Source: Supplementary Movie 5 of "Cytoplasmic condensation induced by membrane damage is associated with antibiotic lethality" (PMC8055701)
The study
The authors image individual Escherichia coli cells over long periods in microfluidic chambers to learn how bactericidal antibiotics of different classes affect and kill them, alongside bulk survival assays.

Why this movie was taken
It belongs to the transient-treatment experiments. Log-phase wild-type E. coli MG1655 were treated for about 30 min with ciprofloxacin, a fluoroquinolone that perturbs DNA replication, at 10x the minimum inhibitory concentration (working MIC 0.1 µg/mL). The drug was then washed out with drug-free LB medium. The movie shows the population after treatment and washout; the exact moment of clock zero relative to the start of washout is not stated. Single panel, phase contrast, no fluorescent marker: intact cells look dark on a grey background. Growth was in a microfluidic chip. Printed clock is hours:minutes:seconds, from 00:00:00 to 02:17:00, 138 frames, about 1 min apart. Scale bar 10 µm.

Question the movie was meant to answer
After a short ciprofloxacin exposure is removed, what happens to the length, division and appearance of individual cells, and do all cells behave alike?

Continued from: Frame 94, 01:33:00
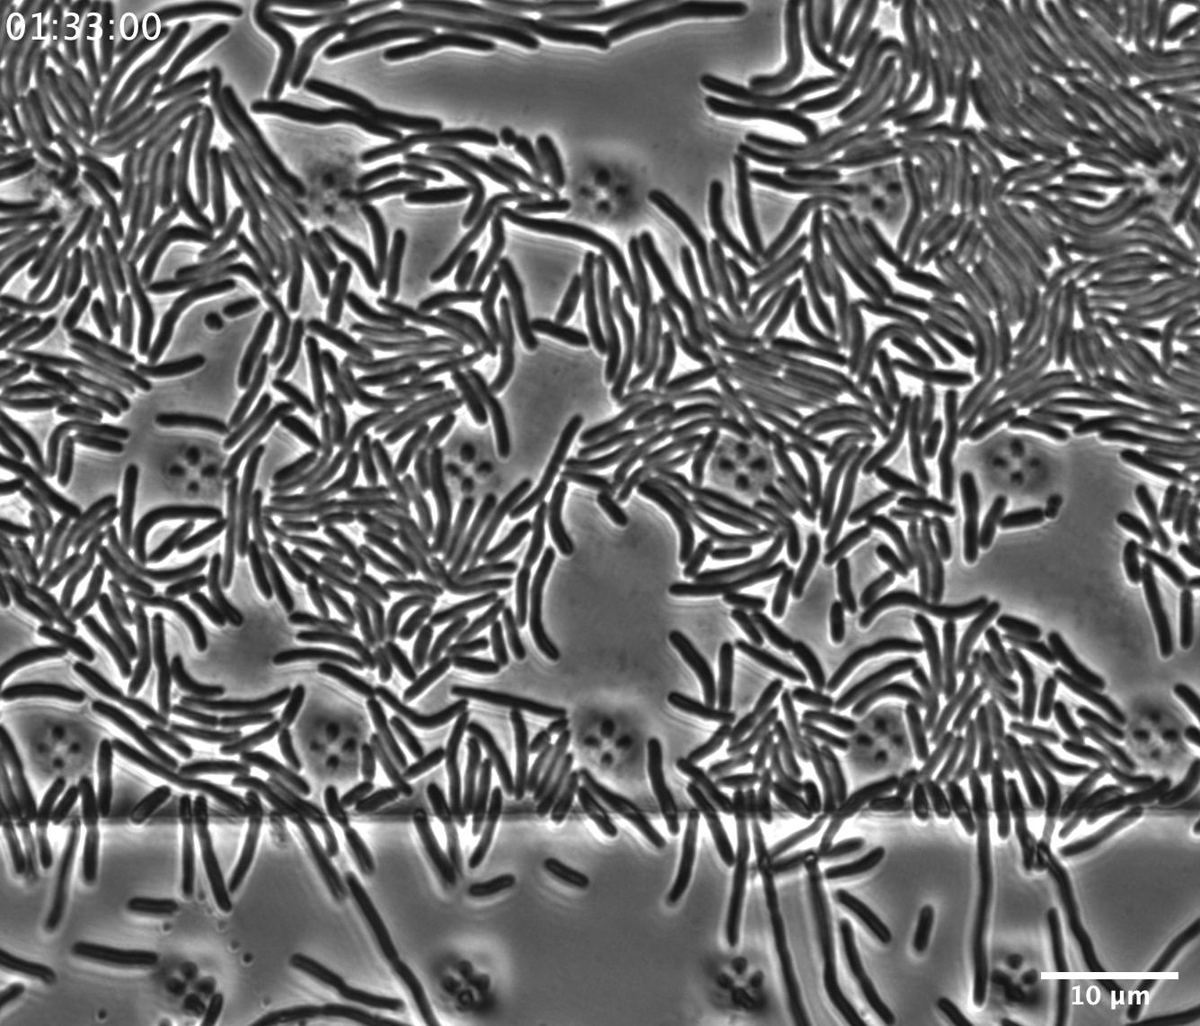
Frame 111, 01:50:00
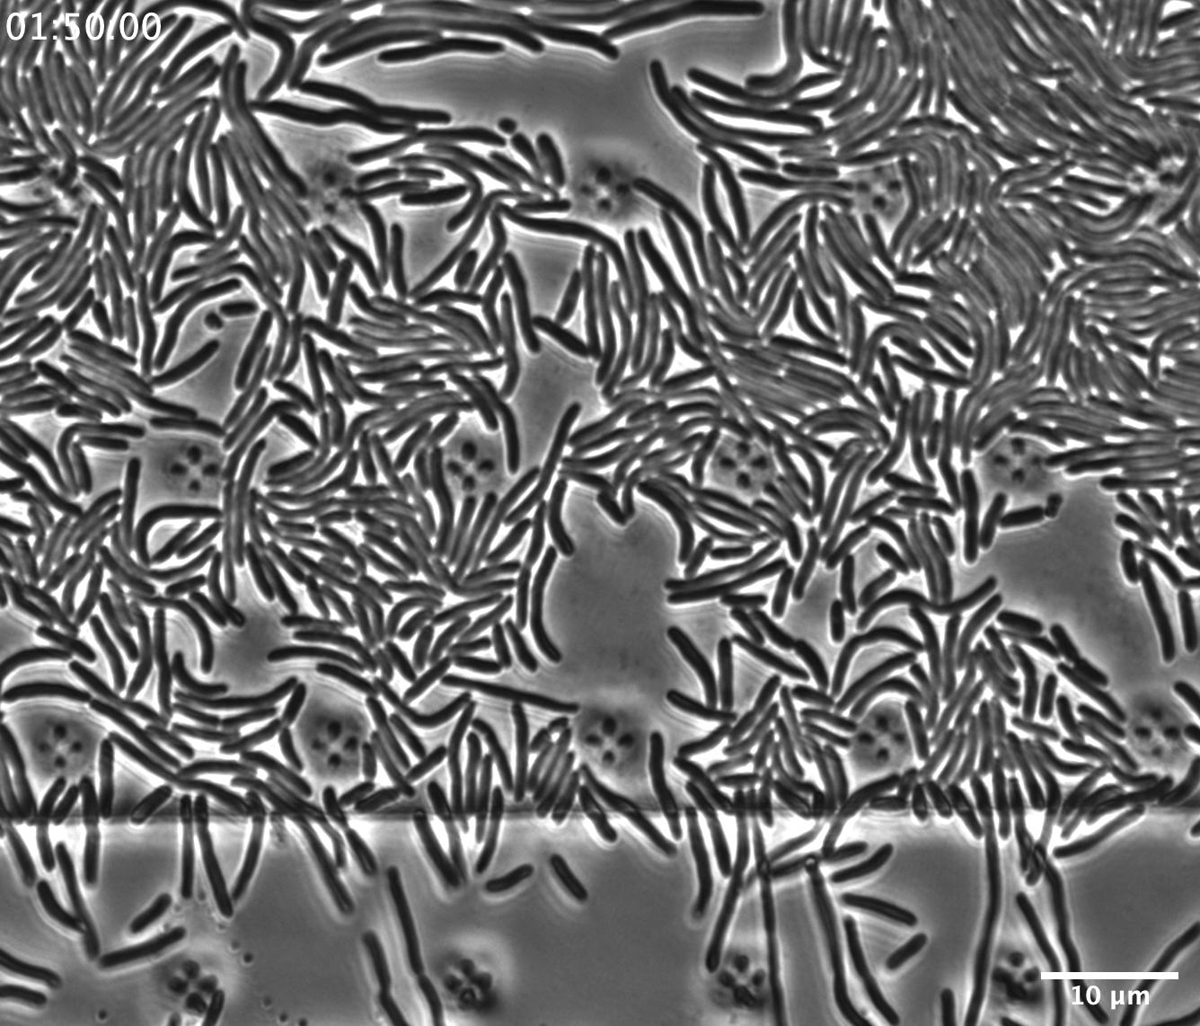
The filamenting cells are still lengthening, and their growth now reshapes the packed colonies because the added wall is not being partitioned into shorter daughters. In the upper-right colony, long rods bend and align in parallel sheets. At its lower margin, several slide past the right-hand support into open space. Near the upper gap, another long cell swings outward among its neighbours, probably pushed by them; that movement alone is not evidence of its growth. Turgor and side-wall synthesis probably supply the force, while crowding bends cells that would otherwise stay straight.

One septum does finish. The polar bud beside the upper central support comes free of its parent rod and shifts away as a nearly round body about 1 µm across. Such a small product may be a minicell without a chromosome, so its release is not a return to normal midcell division, of which I see no convincing case.

A rod on the central gap grows from about 6.2 to 7 µm, while the rods just below the right-hand support add only 0.1 to 0.2 µm, so the spread in growth persists. The small round cell shows no growth and looks slightly smaller and paler, although halos from the rods closing around it could cause that. Slow growth cannot distinguish dormancy from death. I see no clear lysis inside the chamber.

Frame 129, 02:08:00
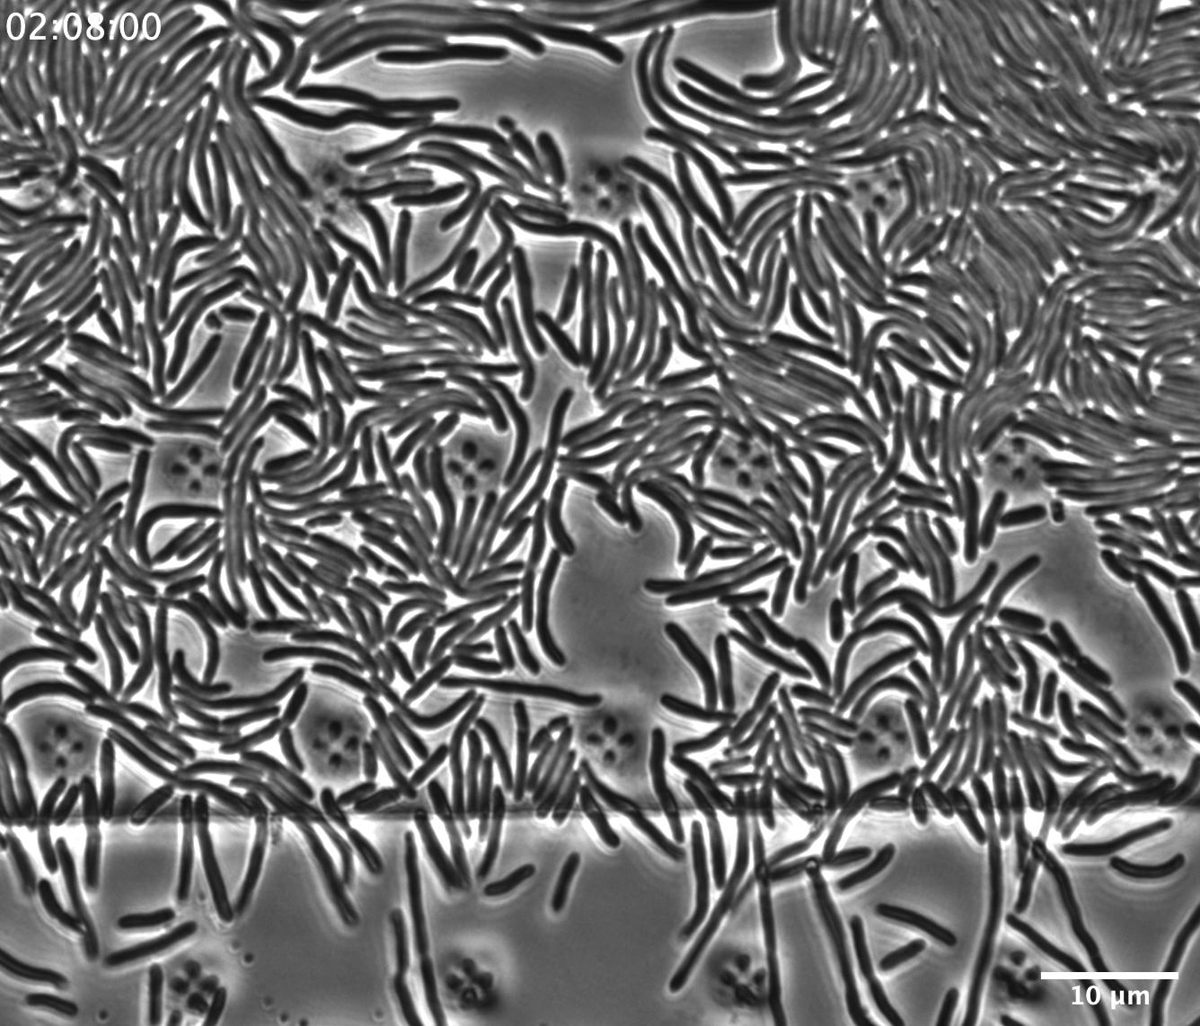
The filamenting cells keep adding length more than two hours into the movie, and I see no convincing midcell septum completed, so the division block outlasts drug removal by far more than a normal division cycle in rich medium (about 20 to 30 min). In the upper-right colony, long rods press into the upper gap and curve along its margin, while others push past the right-hand support and displace a tiny cell there. A long rod near the lower central support extends its free tip about 1.5 µm with its other end almost fixed, which points to growth rather than sliding. Another rod at the central gap, which had kept growing until 01:50, adds almost nothing now, so growth itself is failing in some cells.

Persistent SOS signalling from unrepaired breaks probably keeps SulA high; Lon protease would clear SulA once damage ceases. Unsegregated DNA could also maintain the block.

The rods below the right-hand support remain nearly unchanged, and the round cell does not grow. Two short rods lying end to end near the upper-left support lose most of their dark contrast in this interval, while a rod touching them stays dark. They may be losing cytoplasm, but merging halos of close neighbours can also pale a cell. I see no abrupt lysis.

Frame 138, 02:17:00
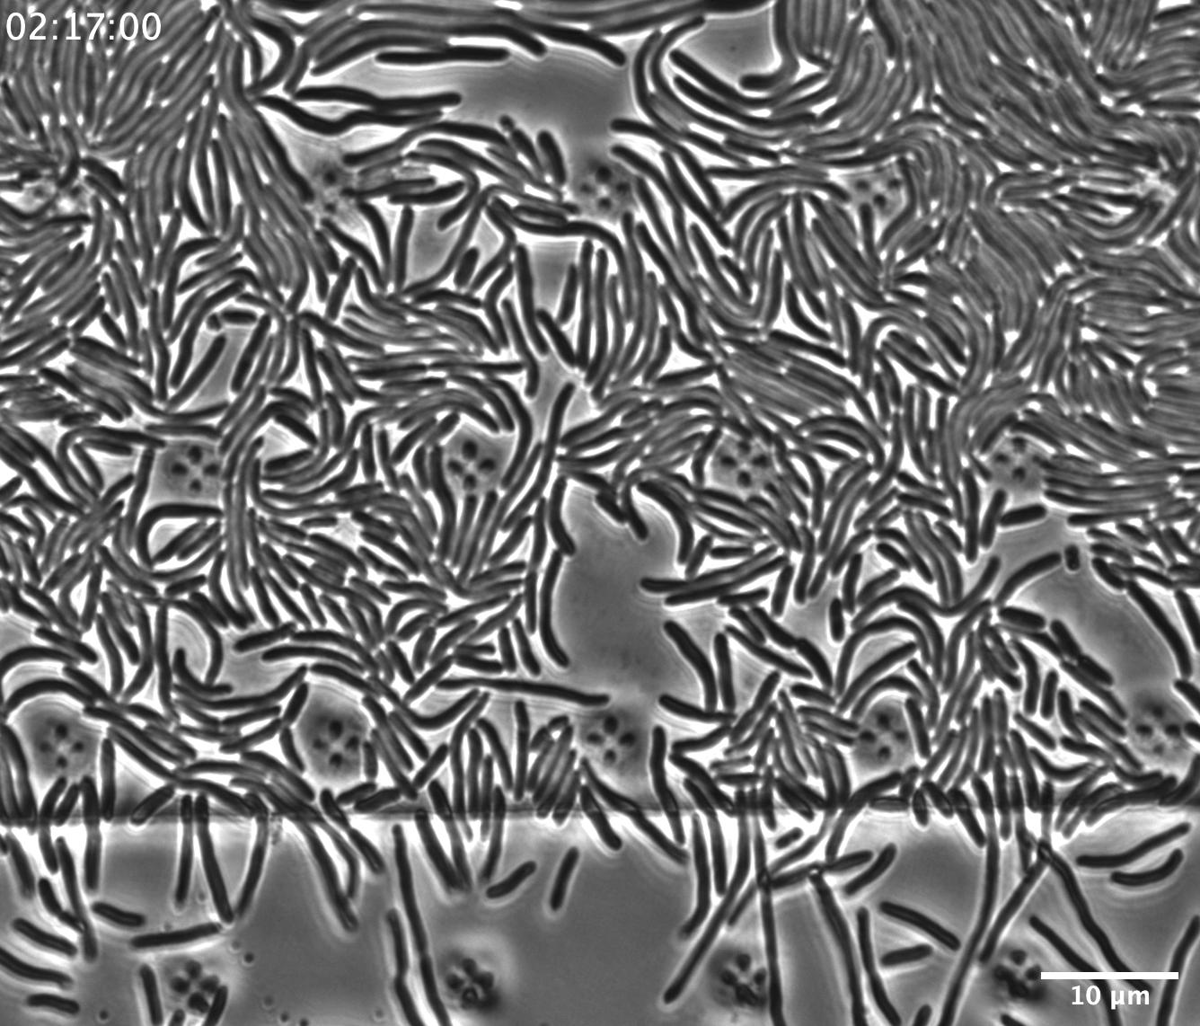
The growing filaments still elongate without dividing as the movie ends. The rod near the lower central support adds about 0.5 µm at its free tip, roughly 0.06 µm per minute. Below the right-hand support, a curved rod advances its free end by about 1.5 µm into open space, but its rear moves with it, so most of this is probably pushing from behind. The bilobed tiny cell beside the support moves about 3.5 µm without enlarging, probably shoved by the advancing colony.

Long cells are not all equally active: one rod nearly 10 µm long in the upper gap shows no clear lengthening, so great length records past growth, not present health. A short cell appears near the channel edge, but flow could have brought it, so I cannot call it a division. The small body released earlier at the upper central support stays small, as expected if it lacks a chromosome.

After 137 minutes, persistent damage signalling or unsegregated DNA probably keeps midcell septation blocked in filaments, while the rods below the right-hand support remain unchanged. The two short rods near the upper-left support stay pale, and another pale body slides between curving rods in the upper gap. Either could be dying cells or cells masked by neighbours' halos. I see no abrupt lysis, so survival remains undecided.

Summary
*E. coli* elongates by inserting side wall and divides when FtsZ-driven constriction builds a septum. Ciprofloxacin traps topoisomerases on cut DNA. In other work, the resulting SOS response makes SulA, which blocks FtsZ while growth continues. At 00:00 the cells were mostly 2 to 4 µm, many already pinched. Until about 00:18 many completed division and some smooth rods began to constrict. By 00:34 separations had become rare and elongation dominated. One isolated rod grew from 4.5 to about 10.5 µm by 01:03 without visible constriction, and another abandoned a half-made midcell pinch and smoothed over. Between 01:03 and 01:50 a short rod pinched off a bud about 1.2 µm long at its pole, the one late septum I could follow. At 01:50 and 02:17, elongating cells bent and aligned within crowded colonies, with no convincing return to midcell septation. Growth slowed with time in the cells followed. Most cells stayed phase-dark with no abrupt lysis, though two short rods faded late. The movie therefore shows growth uncoupled from division after washout. Persistent DNA damage, SulA and unsegregated chromosomes could each maintain that state, but none was measured.

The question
Partly answered. After ciprofloxacin removal, many cells first divide, then lengthen into unpinched filaments; comparing 00:00, 00:34 and 01:18 shows this shift. Cells do not behave alike, but they differ by degree: from 00:34 to 01:50 a rod at the central gap nearly doubled, from 3.9 to 7.1 µm, whereas one below the right-hand support went only from 5.6 to 6.5 µm and the small round cell did not grow. Appearance changes little. Paler packed cells probably reflect neighbouring halos; the two fading rods could be losing cytoplasm. Division cannot be scored reliably in dense colonies, so rare septa may be missed there. Without an untreated control, the drug's contribution is inferred. Survival and eventual recovery remain unanswered, because the movie ends with filaments still growing and intact outlines do not prove viability.

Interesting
First, the polar bud. Septation succeeded at a pole while midcell stayed blocked in longer cells. That favours unsegregated DNA over a complete SulA block, since SulA should stop rings anywhere, but it is one cell. In other work, ciprofloxacin-treated filaments bud mainly at tips (PMC9839882). The round cell and the tiny cell by the right-hand support, small from the start, may likewise be minicells, or dormant or dead cells. A nucleoid stain and an FtsZ reporter would test this.

Second, the isolated rod sped up from about 0.08 to 0.11 µm per minute over the first half hour, then stopped accelerating although it more than doubled in length. Damaged or unreplicated DNA may come to limit gene expression, as in cells arrested for replication (PMC11666246). Rods at the central gap also slowed, but neighbours touch many of these cells. Tracking many cells with a nucleoid marker and constitutive reporter, against untreated controls, would test it.

Third, the abandoned pinch beside the round cell shows that a visible constriction does not commit a cell to divide. SulA could have dismantled its ring, or DNA lying across midcell could have halted it. Imaging FtsZ, SulA expression and the nucleoid in the same cell would separate these.

